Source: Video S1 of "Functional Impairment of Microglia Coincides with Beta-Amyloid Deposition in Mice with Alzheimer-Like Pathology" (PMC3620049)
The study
The authors examine what microglia do in mouse models of Alzheimer's disease that form β-amyloid plaques, compared with control mice. They use two-photon imaging in living mice and in acute brain slices, and separate phagocytosis assays.

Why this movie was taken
It is the control recording for the in vivo laser-lesion test. It shows an 8 month old anaesthetised Cx3cr1+/gfp mouse without the Alzheimer transgenes, imaged through a small cranial window over the parietal bone with the dura intact. GFP (green) makes microglia visible; no other channel is seen. Per the methods, a focal lesion was made at 60 µm depth by aiming the laser at the centre of the field for 300 ms (920 nm, 50 mW), and stacks covering 20 to 80 µm depth (2 µm steps) were taken every minute. Single panel, 36 frames, about 36 min. No clock or scale bar is printed and the field size is not stated. It is not stated exactly how long after the lesion the first frame was taken.

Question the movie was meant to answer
What do microglia and their processes do after a small laser lesion in a control brain, where, and over what time?

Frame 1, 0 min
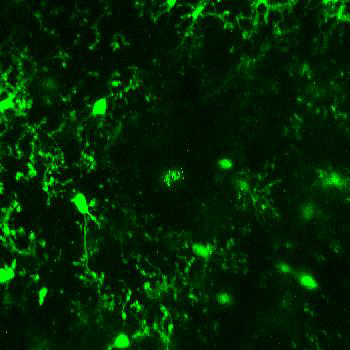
Microglia, the resident immune cells of the brain, are shown here in the superficial parietal cortex, each with a small soma and branched processes that tile the tissue. They express GFP from one Cx3cr1 allele, so neurons, astrocytes and vessels are present but unseen. In healthy cortex the somata stay largely in place while the processes extend and retract over minutes, sampling their surroundings. From other work, injured cells release ATP and nearby astrocytes amplify it; microglia sense the purines largely through P2Y12 and steer processes toward the source. The lesion tests this directed response in a brain without Alzheimer transgenes.

At this first time point the microglia look largely unpolarised. The speckled patch at the centre is probably the lesion itself, autofluorescent damaged tissue rather than a cell, since it has no soma or branches. Few processes lie around it, and no ring of tips encloses it. The surrounding microglia still carry bushy arbors, and the cell to the lesion's left sends its longest process off at an angle rather than at the injury. The sparse zone could reflect damage, a vessel or dim labelling at this depth. If chemoattraction is working, processes from several of these neighbours should converge on the patch.

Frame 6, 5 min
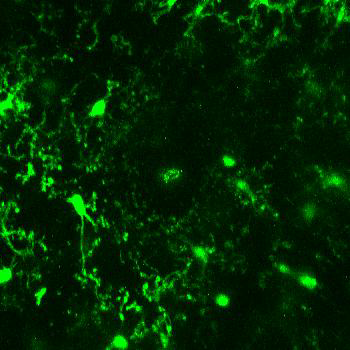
Microglia nearest the lesion appear to be starting a directed response, carried by their fine processes while the cell bodies hold position. Faint process tips are becoming more numerous in the sparse tissue, mainly below the injury and more weakly to its right and lower left, most clearly by 4 to 5 min. The cell to the lesion's left keeps its long process pointing away, but more small tips appear on its lesion-facing side. This fits actin-driven tip growth biased by a purine gradient, although the movie reports neither ATP nor receptor activity, and tips entering the imaged depth could look similar.

The response is still partial and uneven. No tips reach the lesion core, which persists without a surrounding ring, and the tissue above it remains nearly empty. Just right of the lesion, a microglia's dim soma and its outward process brighten together, which fits a small shift in depth better than process growth, so part of the gain on that side may not be attraction. Growing rows of tips that keep advancing inward would settle it.

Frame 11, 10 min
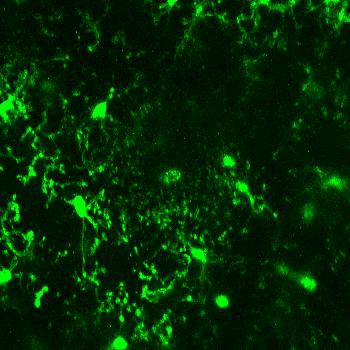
Microglia around the lesion are now clearly mounting a directed response: the sparse tip growth below the injury has become a dense front that keeps advancing. From 6 min onward, tips multiply between the lesion and the microglia below it. By 10 min they form a broken arc from the left, beneath and round to the right, its inner edge closer to the core. This sustained inward progress strengthens the case for chemoattraction over a focus change, probably with many cells reading the same purine gradient.

The somata stay in place, so the cells are redeploying processes rather than migrating. The microglia below and right of the core now extends a process toward the injury, while the left-hand cell gains lesion-facing tips but keeps its long process pointing away. The cell just right of the core gains tips on its lesion-facing side while its fine outer branches become sparser, probably an early withdrawal, even as its soma comes into clearer view. Thicker branches farther below persist.

Tips have not yet sealed off the core. Its clearer rim could be changing damaged material rather than microglial contact, and the tissue above remains nearly empty.

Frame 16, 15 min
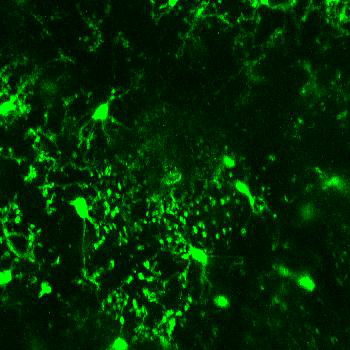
Microglia are now converting surveying arbors into many lesion-directed processes with bulbous ends. Below and left of the injury, the fine tips of 10 min become more numerous, brighter and rounder bulbs, many elongated toward the core, and by 14 to 15 min the front reaches just beneath it. In other work, processes near a cortical laser injury thicken their bulbous endings as they spread toward it [PMC4424843]; here the bulbs probably mark actin-rich leading tips, their thin shafts too faint or out of plane to see.

Recruitment also reaches deeper into the surrounding tissue. The thick curved branch below the core breaks up from 11 min into separate bulbs, so remodelling farther out is now evident, probably by withdrawing old branches while building directed ones. The upper-left microglia shows more distinct processes on its lower side, some angled toward the injury. To the right of the core, the upper of two neighbouring somata gains a faint branch reaching toward the lesion at 13 to 15 min, so that side is joining in.

Somata still hold position. The core keeps roughly its earlier brightness without a closed bulb ring, and only faint, fine tips appear above it, so the response remains lopsided.

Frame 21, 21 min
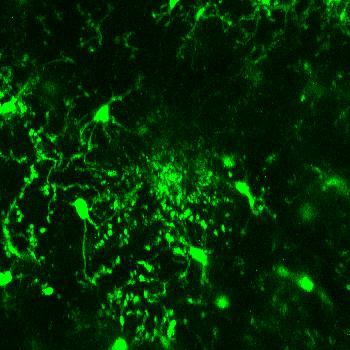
Microglial processes have now reached the injury and are converging on it as a dense mass. The core keeps its rim at 16 min and loses it by 17 min. From 19 to 21 min fine, closely packed GFP-positive tips fill and surround the site, continuous with the front below. That continuity favours microglial contact over a change in lesion autofluorescence. The tips cover the core without first closing a hollow ring, though they could lie above or below it in depth. This probably builds a barrier around damaged tissue; nothing here shows engulfment.

Below the core, signal is still rising close to the injury while it begins to fall farther out, beside the lower-right microglia, so material is probably moving inward rather than only being added. On the left, processes line up as streaks aimed at the core. Just right of the core, a second cluster of tips thickens where the neighbouring cell's lesion-facing branch had reached, and moves closer to the mass. By 21 min the right side carries as much signal just outside the mass as the tissue below. Somata still hold position, and the left-hand cell keeps its outward process, so commitment is partial. Above the core, only a narrow fringe of fine tips appears, with largely empty tissue beyond.

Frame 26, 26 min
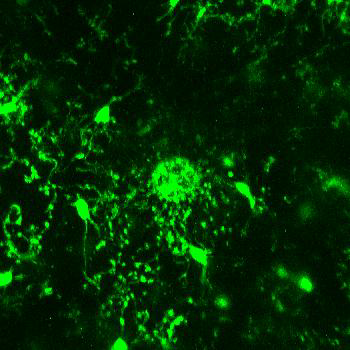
Microglial processes are now packing into a compact, rounded enclosure around the injury. The loose mass of 21 to 22 min thickens at 23 to 24 min, absorbs the separate cluster to its right, and by 25 to 26 min has a nearly circular outline, about three soma widths across, still frayed by loose tips at its sides and lower edge. Its bright rim and darker pockets, more in the upper half by 26 min, suggest tips flattening and interlocking over unlabelled damaged material. The rim forms only after the tips have arrived and probably marks where they meet damaged tissue and stop; whether they seal it or take up debris is not shown.

Supply comes from more than one side. From below, the microglia below and right of the core sends strands of bulbs into the mass. The right side fills last, as its cluster condenses inward by 24 to 26 min, fitting inward delivery. On the left, the lesion-directed streaks persist, and at 24 to 25 min one thickens into a strand reaching the mass. The fringe above has largely condensed into the rim, though the tissue beyond stays sparse. Somata hold position, and the topmost microglia keep their branched arbors, so recruitment is still local and lopsided.

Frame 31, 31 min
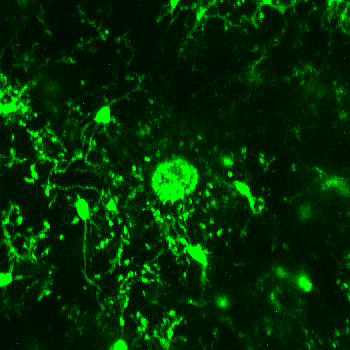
Microglia are now consolidating the enclosure rather than enlarging it. Its diameter barely changes, shrinking by about 6% at most, while the loose tips fringing its sides merge or withdraw, giving a clean edge by 29 to 31 min. Dark pockets persist in the upper half and the lower half is more solid, matching the earlier and heavier supply from below. Inward advance has probably stalled against damaged tissue or neighbouring tips, perhaps as the attractant falls; neither is measured.

Behind the enclosure, scattered bulbs thin and more continuous processes appear. Strands still link the lower-right microglia toward the mass, the upper-left cell shows longer downward processes, and by 30 to 31 min a beaded row runs upward from near the end of the left-hand cell's outward process. This suggests shafts filling in behind the tips, though they could be entering the imaged depth. Somata stay put, and the tissue above remains sparse.

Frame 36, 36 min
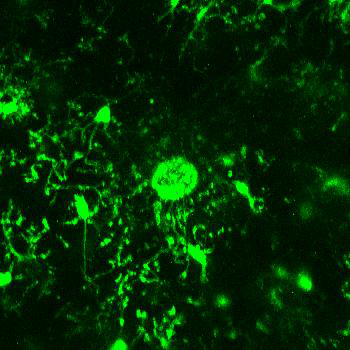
Microglia now hold a stable enclosure while still directing processes toward it. The mass keeps its diameter and smooth edge, and its upper dark pockets look smaller and more finely divided, probably as tips rearrange or fill remaining gaps. The plateau supports a stalled inward front, though not an ended response: beneath the mass, bulbs and strands give way to slender, parallel processes aimed at its lower edge, and by 35 to 36 min a process also approaches its left side.

The left-hand microglia keeps remodelling without committing fully. Its slender oblique branch on the lesion-facing side fades after 32 min and a short, thick branch takes its place, while another short branch points the opposite way. Its long outward process persists. The downward far end of that process fades from about 33 min, and a thin side-running process near its end straightens toward the lower-right microglia rather than aiming at the lesion. A small loop beside the lower-right microglia at the end could be a cup-like ending, but uptake is not shown.

Somata have shifted by less than one soma width throughout, partly together with the surrounding tissue. Over 36 min this control response is therefore local process redeployment, heaviest from below, with sparse tissue above.

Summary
Microglia survey cortex with motile processes. In other work, ATP from damaged tissue, sensed largely through P2Y12, steers those processes to injury; this movie shows the behaviour, not the signal. At 0 min the GFP-positive microglia were largely unpolarised, with few processes near the speckled, probably autofluorescent lesion. Fine tips gathered mainly below it by 4 to 5 min, forming a broken advancing arc by 10 min. By 14 to 15 min bulbous tips were brighter and more numerous, and a thick branch below had begun breaking up, suggesting that microglia rebuilt existing arbors. Tips covered the core at 19 to 21 min and packed into a rounded enclosure, about three soma widths across, by 25 to 26 min. Its diameter then barely changed while its edge smoothed and its dark pockets shrank. By 36 min slender processes pointed at its lower edge. Somata shifted by less than one soma width, partly with the tissue, so nearby microglia probably walled off damage by redeploying processes.

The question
Microglia in this control brain send processes to the lesion while their somata stay put. Compare 0 and 10 min for onset, 21 min for arrival, and 26 and 36 min for enclosure and plateau. The response is earliest and strongest from below; the right side joins later with a dense cluster, the left contributes less, and the tissue above least. The topmost microglia keep branched arbors. The movie answers what, where and when clearly for this lesion, but only partly for mechanism and function: purines, sealing and uptake are not shown. Times count from the first frame, not the lesion. Without a scale, speed and range cannot be given in micrometres, and one recording cannot show what is typical.

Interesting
1. The response is lopsided in strength and timing: the enclosure's lower side reaches half its final signal by about 17 to 18 min, its left by 20 to 21, its top by 22 to 23 and its right by 24 to 25, and few processes come from above even at 36 min. Microglia above may be scarce or outside the imaged depth, or a vessel may intervene. I am sure of the asymmetry but not its cause. Vessel labelling, single-slice analysis and repeated lesions would test it.

2. The enclosure stops growing by about 26 min, yet fills and smooths until 36 min. The damaged volume may set its size, or crowding or fading attractant may halt advance. I am confident of the plateau and unsure why. Varying laser dose with a dead-cell dye and an ATP sensor would separate these.

3. Nearby microglia redeploy some processes and keep others. The left-hand cell gains lesion-facing branches but keeps its long outward process, and the cell just right of the lesion keeps its main process pointing away while tips gather on its lesion-facing side. Stable processes may ignore the cue, perhaps through microtubule support or other contacts. I am moderately sure, since depth can hide branches and some right-hand cells shift in depth. Sparse labelling with 3D tracing and a microtubule reporter would help.

